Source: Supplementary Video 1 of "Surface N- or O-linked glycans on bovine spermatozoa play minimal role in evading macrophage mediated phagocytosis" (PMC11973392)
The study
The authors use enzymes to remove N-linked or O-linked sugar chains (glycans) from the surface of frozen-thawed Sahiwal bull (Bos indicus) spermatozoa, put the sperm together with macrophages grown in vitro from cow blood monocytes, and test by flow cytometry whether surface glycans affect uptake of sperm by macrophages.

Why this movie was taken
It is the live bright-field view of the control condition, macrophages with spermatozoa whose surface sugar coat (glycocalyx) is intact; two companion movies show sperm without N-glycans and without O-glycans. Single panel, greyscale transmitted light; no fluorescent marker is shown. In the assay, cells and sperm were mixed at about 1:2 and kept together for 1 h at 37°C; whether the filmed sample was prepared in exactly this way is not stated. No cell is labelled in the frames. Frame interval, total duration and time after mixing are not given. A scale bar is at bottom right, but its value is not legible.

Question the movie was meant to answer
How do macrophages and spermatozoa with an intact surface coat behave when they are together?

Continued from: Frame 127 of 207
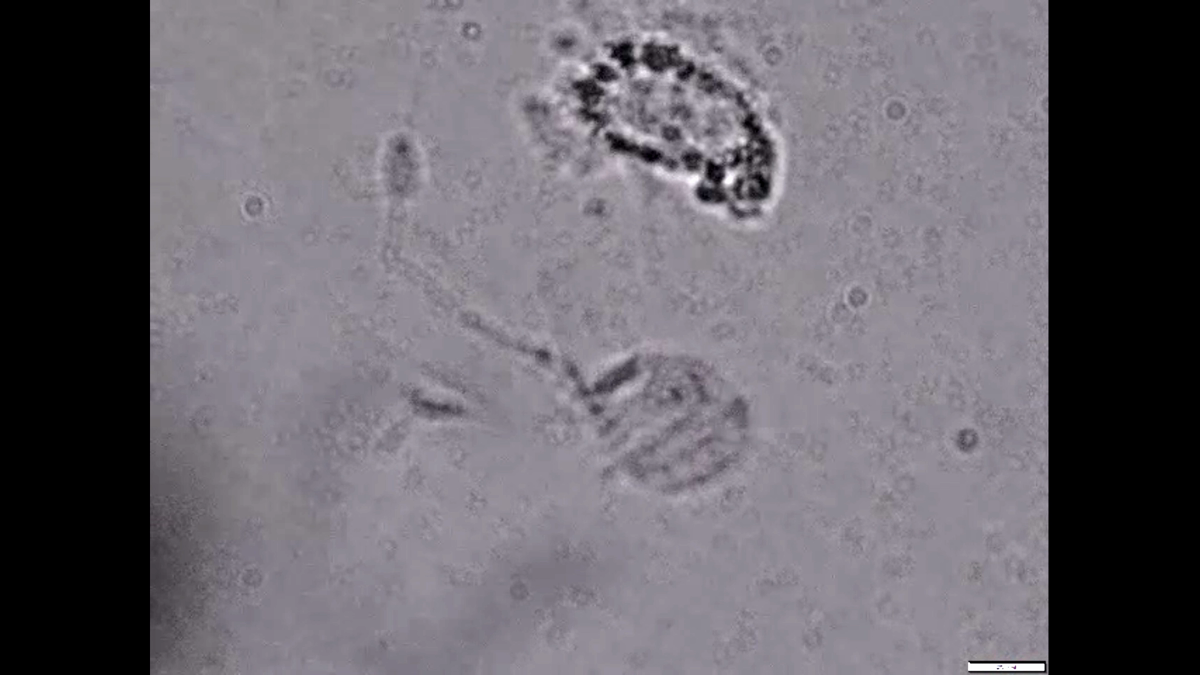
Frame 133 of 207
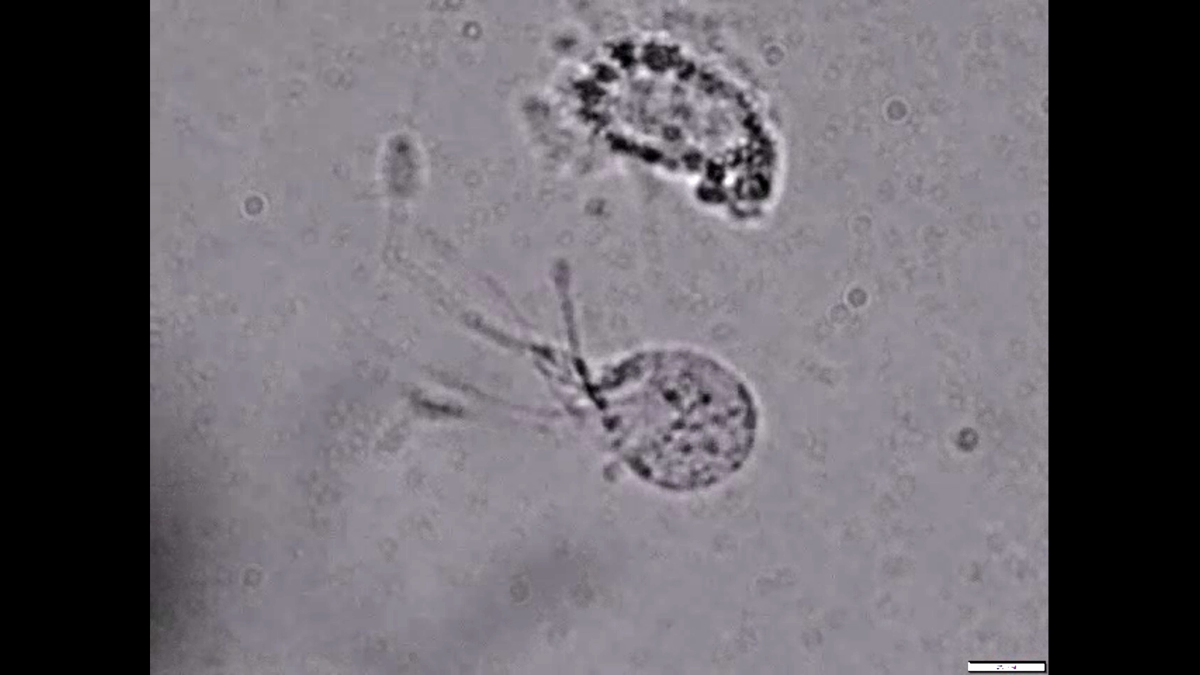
The macrophage still has its sperm tethered, and this second recovery shows that neither cell was lost during the fading. Its outline, granules and convergent tails return in one step, with the upright sperm on the same base at nearly the same angle and exposed length. The distant sperm also regains its faint tail running toward the macrophage. Such an exact return makes a real tilt out of focus less likely and supports encoding loss. The rod along the contact margin is paler and mottled again, so its darkening in the last note was probably part of the same loss.

The macrophage's second dark granule reappears beside the large one at the end. Its third appearance in about the same place favours a lasting vesicle that drifts through focus over chance grouping, though its contents remain unknown. The pale zone still holds few granules and no sperm outline, and no membrane advances along the tails, so binding persists without visible uptake.

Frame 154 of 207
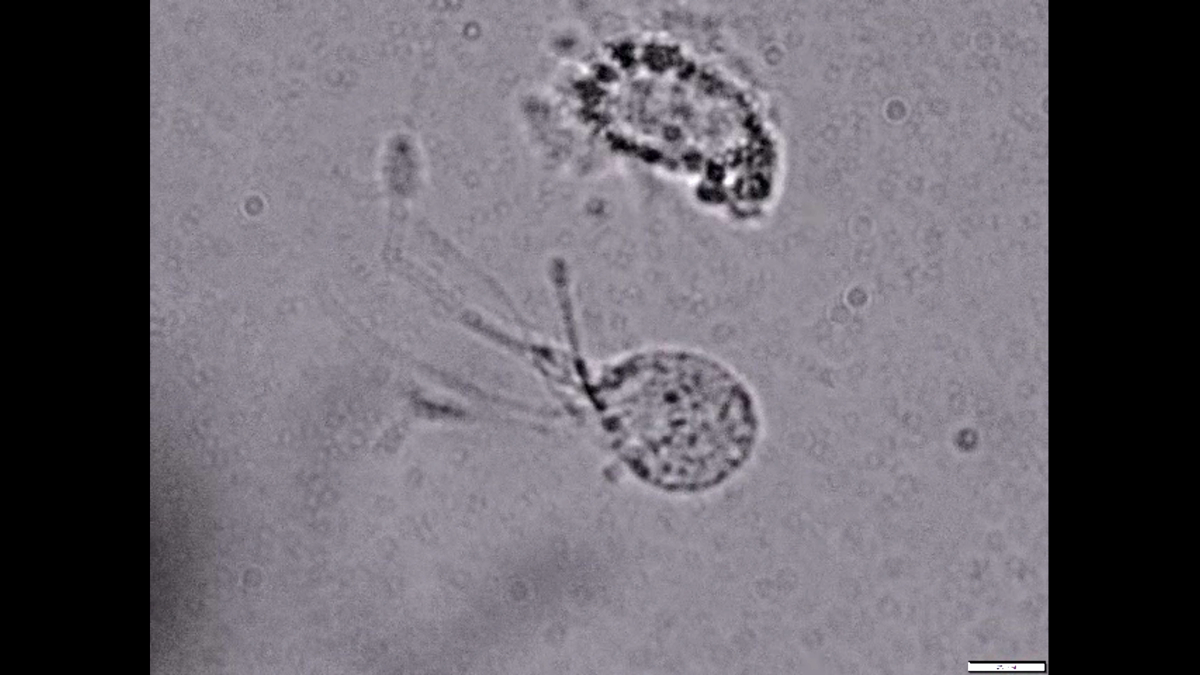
The macrophage goes on holding its sperm by the same patch while the upright sperm makes one of its widest swings. Its free end tips toward the cell, then swings away by about five degrees and returns most of the way, roughly 1.4 micrometres if the flat sperm head nearby has the usual bull length of about 9 micrometres (PMC9832681). The base and exposed length do not change. This is a larger version of the earlier rocking about a fixed hold, with no bend travelling along the tail, so it looks passive rather than a flagellar beat, though sparse sampling could hide a weak one.

The cytoplasm stays fluid: the fine granules rearrange without net direction, the large dark granule keeps its place, and its partner fades, returns weakly and is indistinct again at the end, as expected of a vesicle drifting through focus. The short dark streak near the far margin appears only in the last, crisper image, so it cannot be taken as a new vesicle or ingested sperm. Fine texture now also reaches into the pale zone, so its apparent emptiness was partly lost detail.

The distant sperm's tail can now be followed more continuously toward the contact bundle, with a second thin flagellum beside it, which strengthens the case for tethering by tails, though overlap remains possible. No membrane advances, so attachment persists without visible uptake.

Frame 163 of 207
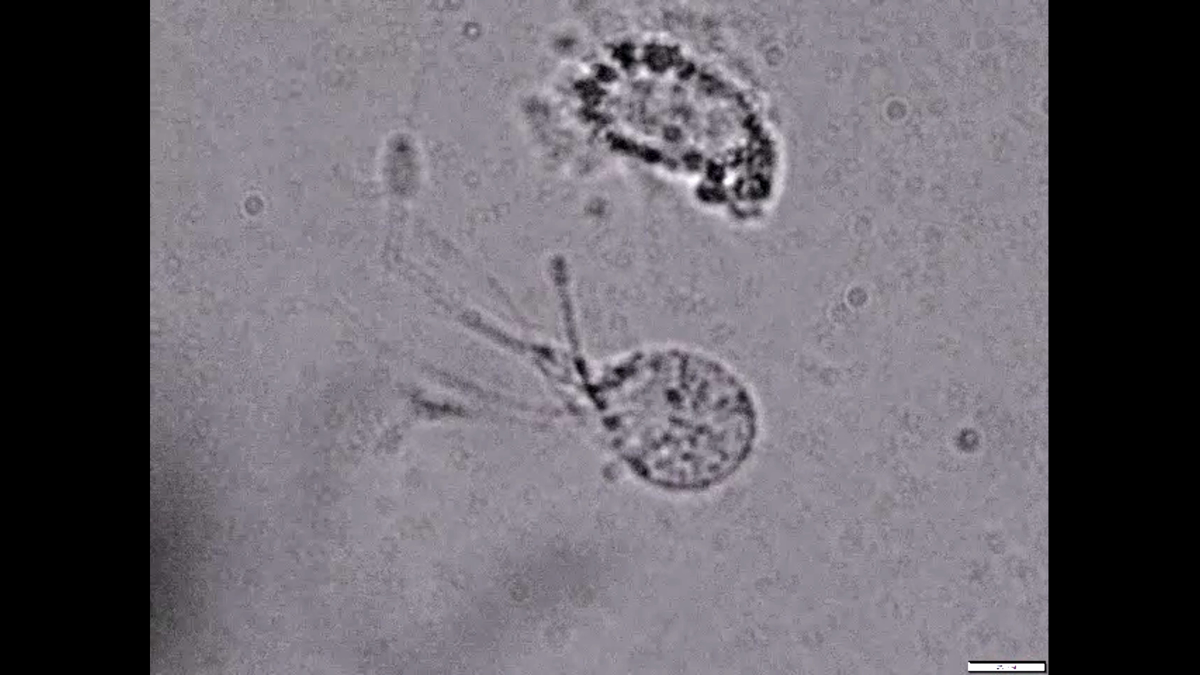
The macrophage's cytoplasm keeps churning on a small scale while its grip on the sperm stays unchanged. The short dark streak near its far margin breaks up almost at once, and another appears briefly under the upper margin. Such streaks are therefore probably chance alignments of moving granules, not ingested sperm, which should persist as compact bodies. The large dark granule again holds its place, with small neighbours coming and going beside it.

The zone behind the contact patch looks clearer again at the end, while granules deeper in the cell remain distinct. This partly restores the case for a region that excludes vesicles, though smoothing could still contribute.

The upright sperm keeps its base, angle and exposed length, no tail beats, and the beaded margin beside the contact has not advanced. The fainter distant tails are probably lost detail, since the sperm heads have not moved. Binding persists without visible uptake.

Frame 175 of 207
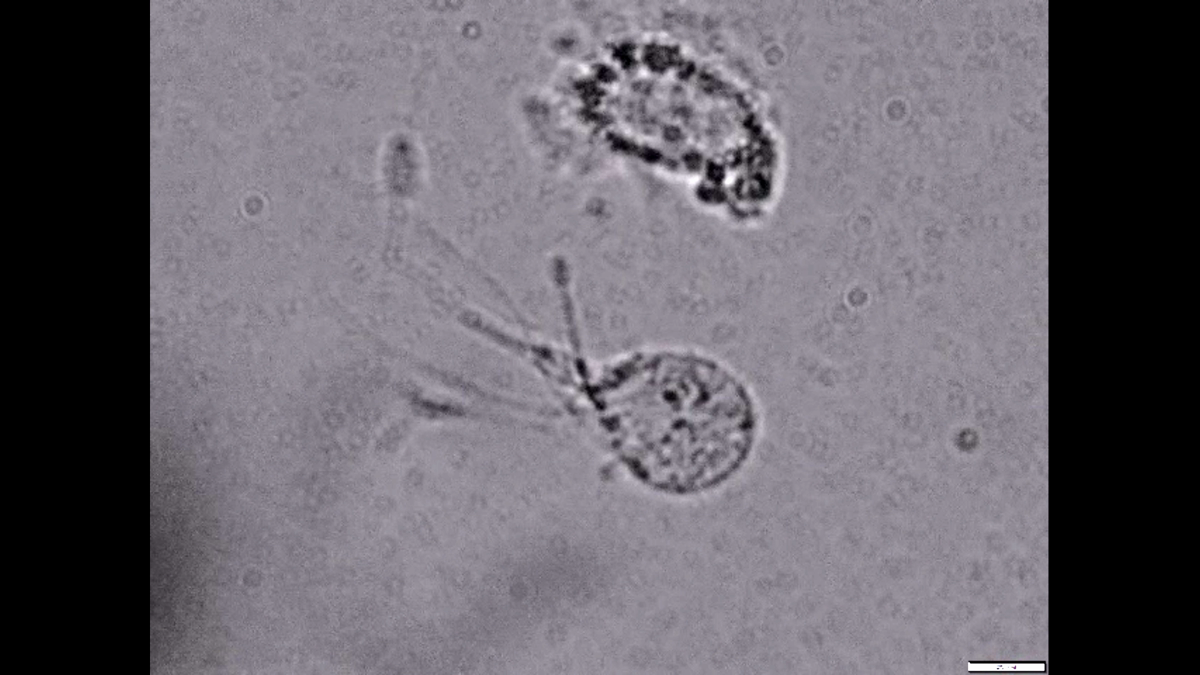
The macrophage still tethers its sperm without taking them in, while a curve of small dark granules becomes distinct beside the large dark granule, arching around a pale spot. The curve includes the place where the partner granule has kept returning, and a fainter version of the same curve has stayed beneath the jostling granules through the film so far. This is therefore probably a lasting structure coming into crisp view, such as vesicles held around a clear vacuole, rather than a new gathering. It lies away from the contact patch and no sperm head or tail can be recognised in it, so it is not evidence of a recent phagosome, although earlier ingested material cannot be excluded.

The zone behind the contact patch stays nearly free of granules even in this crisper image, which makes smoothing a weaker explanation and favours a real region that excludes vesicles. Two dark bodies deeper in the cell have also kept their places along its edge. A fixed border of this kind would fit a nucleus, though nothing here stains it.

The distant sperm's faint flagella reappear along the same paths toward the bundle, confirming that their fading was lost detail. The upright sperm keeps its base, angle and exposed length, and no tail beats.

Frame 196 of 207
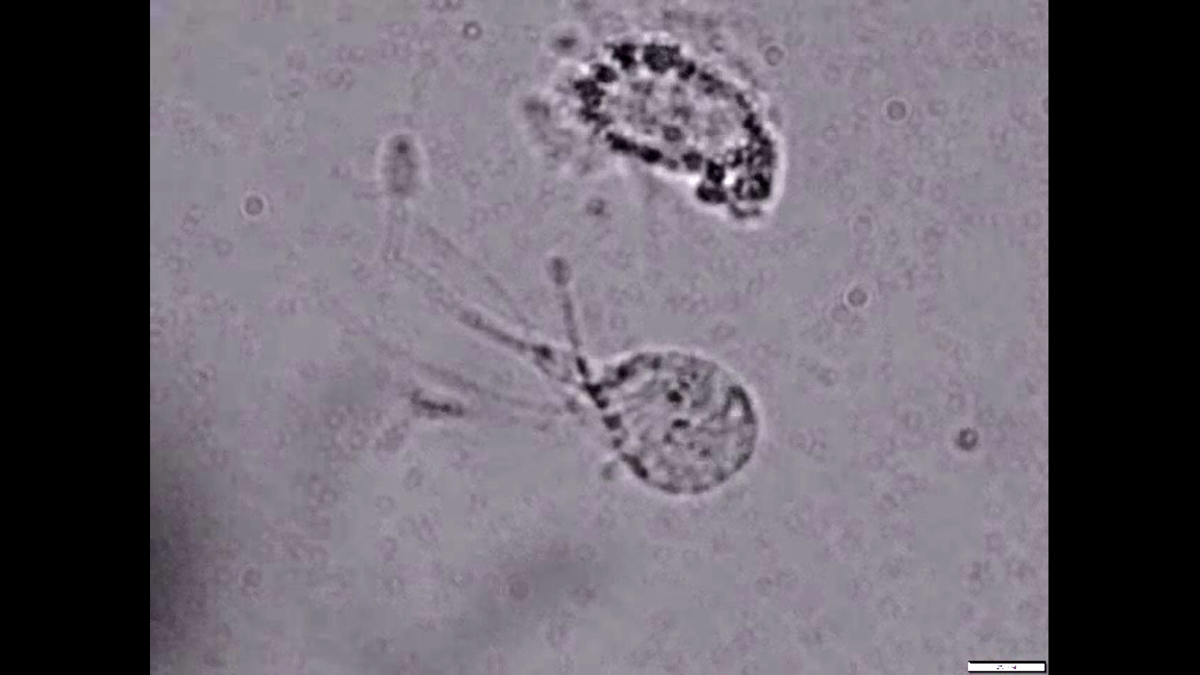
The macrophage changes its far margin, on the side opposite the sperm, while the contact itself stays static. Late in the interval a dark line develops just under that margin, and by the end it borders a small pale wedge, with the outline there pushed very slightly outward. This could be a clear vacuole under the membrane, a small bleb where membrane lifts off the actin cortex, or a surface fold coming into focus. It builds over more than one image, and a dark streak stood in about the same place near frame 154, so a recurring surface feature is more likely than encoding loss alone, though the softer final image may exaggerate it. No sperm lies nearby, so it is probably not a phagosome containing one.

The curve of granules around a pale spot loses its sharpness early, but a faint remnant stays in place beside the large dark granule, so it has gone out of clear view rather than dispersed. The two dark bodies deeper in the cell also hold still.

The upright sperm swings toward the macrophage, away and partly back, by up to about three degrees, on an unchanged base and exposed length. No tail beats and no membrane advances along the cluster. Tethering without visible uptake continues.

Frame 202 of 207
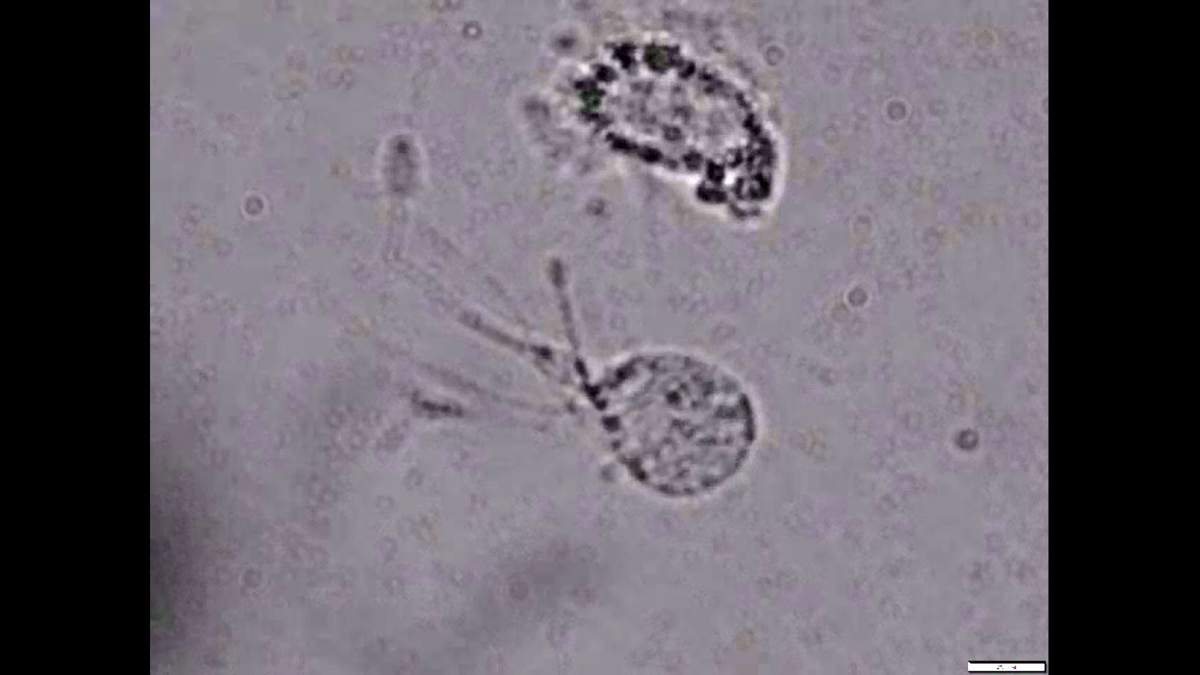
The macrophage loses the small pale wedge under its far margin, so that structure was short-lived rather than a stable vacuole. The wedge holds its shape at first, breaks up as granules appear across it, and is gone by the end, while the outline there draws back very slightly. A small bleb settling back, or a fold or granule-free pocket filling in, would fit. Exaggeration by smoothing now looks more likely too, because the wedge dissolves just as fine texture returns across the cell. A dark segment remains along that margin, perhaps granules lined up beneath the membrane or part of a surface fold.

The cytoplasm is still fluid: the large dark granule holds its place while the dark body deeper in the cell becomes indistinct among rearranged vesicles. At the contact patch, the upright sperm leans away only within its earlier rocking, with its base and exposed length unchanged. No tail beats and no membrane advances, so the far-margin change was not coupled to visible sperm uptake.

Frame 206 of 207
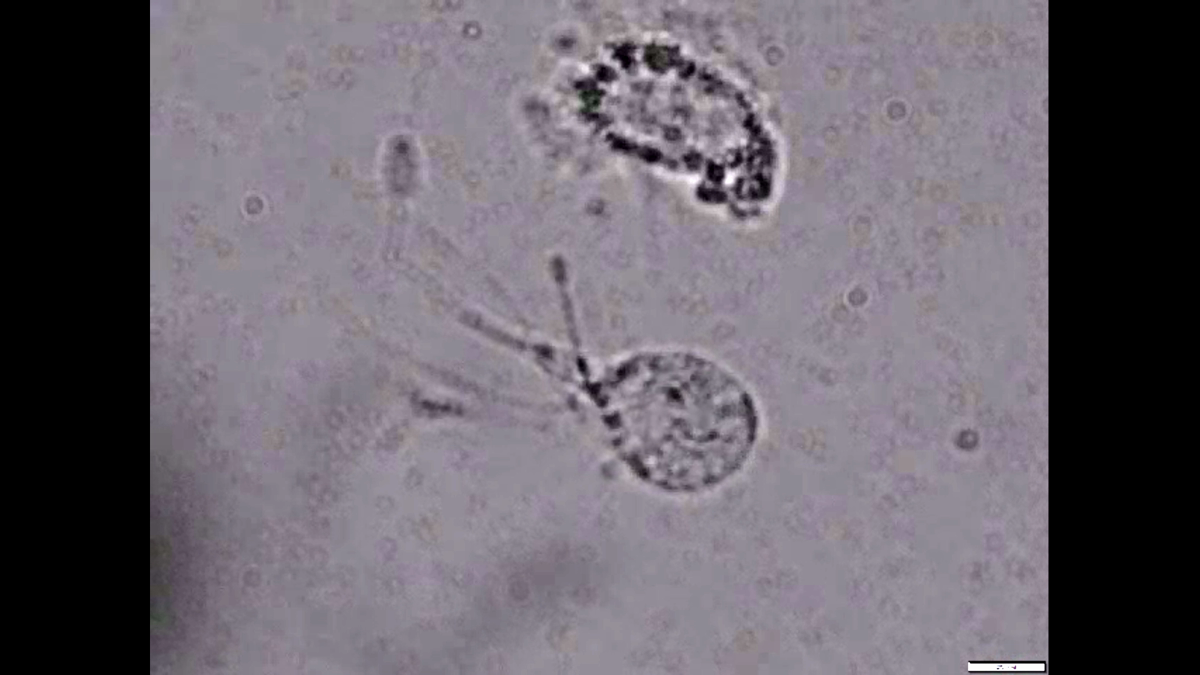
The macrophage ends the movie still tethering its sperm at the original contact patch, with its cytoplasm still fluid and no sperm visibly engulfed. Its granules rearrange in one step midway, leaving a short dark curve deep in the cell below a smooth pale area. One end of this curve lies where a dark body has held its place for most of the film, so the curve is probably that body joined by passing granules rather than a sperm tail or phagosome. The large dark granule keeps its place, and the dark segment beneath the far margin also persists, which favours a membrane fold or held granules over a chance line-up.

The upright sperm tips slightly back toward the macrophage, within its earlier rocking, with its base and exposed length unchanged. Across the film, sperm with an intact glycocalyx remain bound without visible uptake. That fits binding that stalls before engulfment, but a short recording, weak macrophage activity or poor sperm orientation could look the same; this one cell cannot show that the glycans are responsible.

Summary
A macrophage normally binds a target through surface receptors, then drives actin-rich membrane around it until a phagosome seals. Here a rounded, granular cell, most likely a macrophage, shows only the first step. At frame 1 several sperm already converge on one patch of its margin, some apparently by their tails. The attachment persists to frame 206: the upright sperm rocks by about five degrees about a fixed base, most widely between frames 139 and 154, but keeps its exposed length; no tail visibly beats and no membrane cup advances. Meanwhile small granules reshuffle without net direction, so the cytoplasm is fluid, though Brownian motion may explain this. A few bodies stay in place throughout: one large granule, a faint curve of granules beside it, and two deeper bodies along the edge of a quieter pale zone, perhaps the nucleus. The cell and sperm fade near frames 61, 118 and 124 to 129 but return in place by frame 130, so this was probably encoding loss rather than lysis or uptake. A pale wedge under the far margin, away from the sperm, forms by frame 196 and is gone by 202. Elapsed times are unknown, and only about one frame in three is a new image.

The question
The movie answers the question partly. In this field, one probable macrophage and several sperm with an intact glycocalyx stay in stable contact without visible engulfment. Frames 1, 55, 163 and 206 show the same convergence on one patch and the same exposed upright sperm; frame 118 is unreliable because moving detail is lost. The film cannot show how binding began, exclude sperm ingested earlier or hidden by focus, or say whether uptake would follow later. Nor can it show that glycans restrain engulfment. In buffalo sperm exposed to neutrophils, enzymatic removal of O-glycans and sialic acid raised phagocytosis (PMC7483552), so restraint is plausible. But the two enzyme-treated companion films, one field each, also show sperm held around a cell with no obvious change between start and end, so a comparison needs many cells and known times. Weak macrophage activity, sperm damaged by freeze-thawing or awkward geometry could look the same.

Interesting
First, sperm converge on one patch while the remaining margin stays free. This could mean a polarised, receptor-rich adhesive site, or sperm that had already clumped. I am confident of the pattern but not its cause. Filming first contacts, with receptors and F-actin labelled, would separate these.

Second, some heads lie away from the macrophage with tails running toward it, suggesting tail tethering, which might hinder engulfment. Confidence is moderate, because overlap could mimic it, and the upright sperm's narrow, bulbous free end could be a tilted head or a bent tail. Confocal stacks with head, tail and macrophage-membrane labels, scored against uptake, would test it.

Third, the two cells differ: the sperm-bearing cell's granules jostle, whereas the neighbour's coarse granules stay almost fixed, apart from a slow closing-up of a few at one end, and no sperm is clearly attached. The neighbour could be a loaded or dying macrophage, or another cell type. The contrast is clear; the identity is uncertain. A viability dye, CD14 or CD68 staining, a lysosomal dye and granule tracking would show whether cell state governs binding.

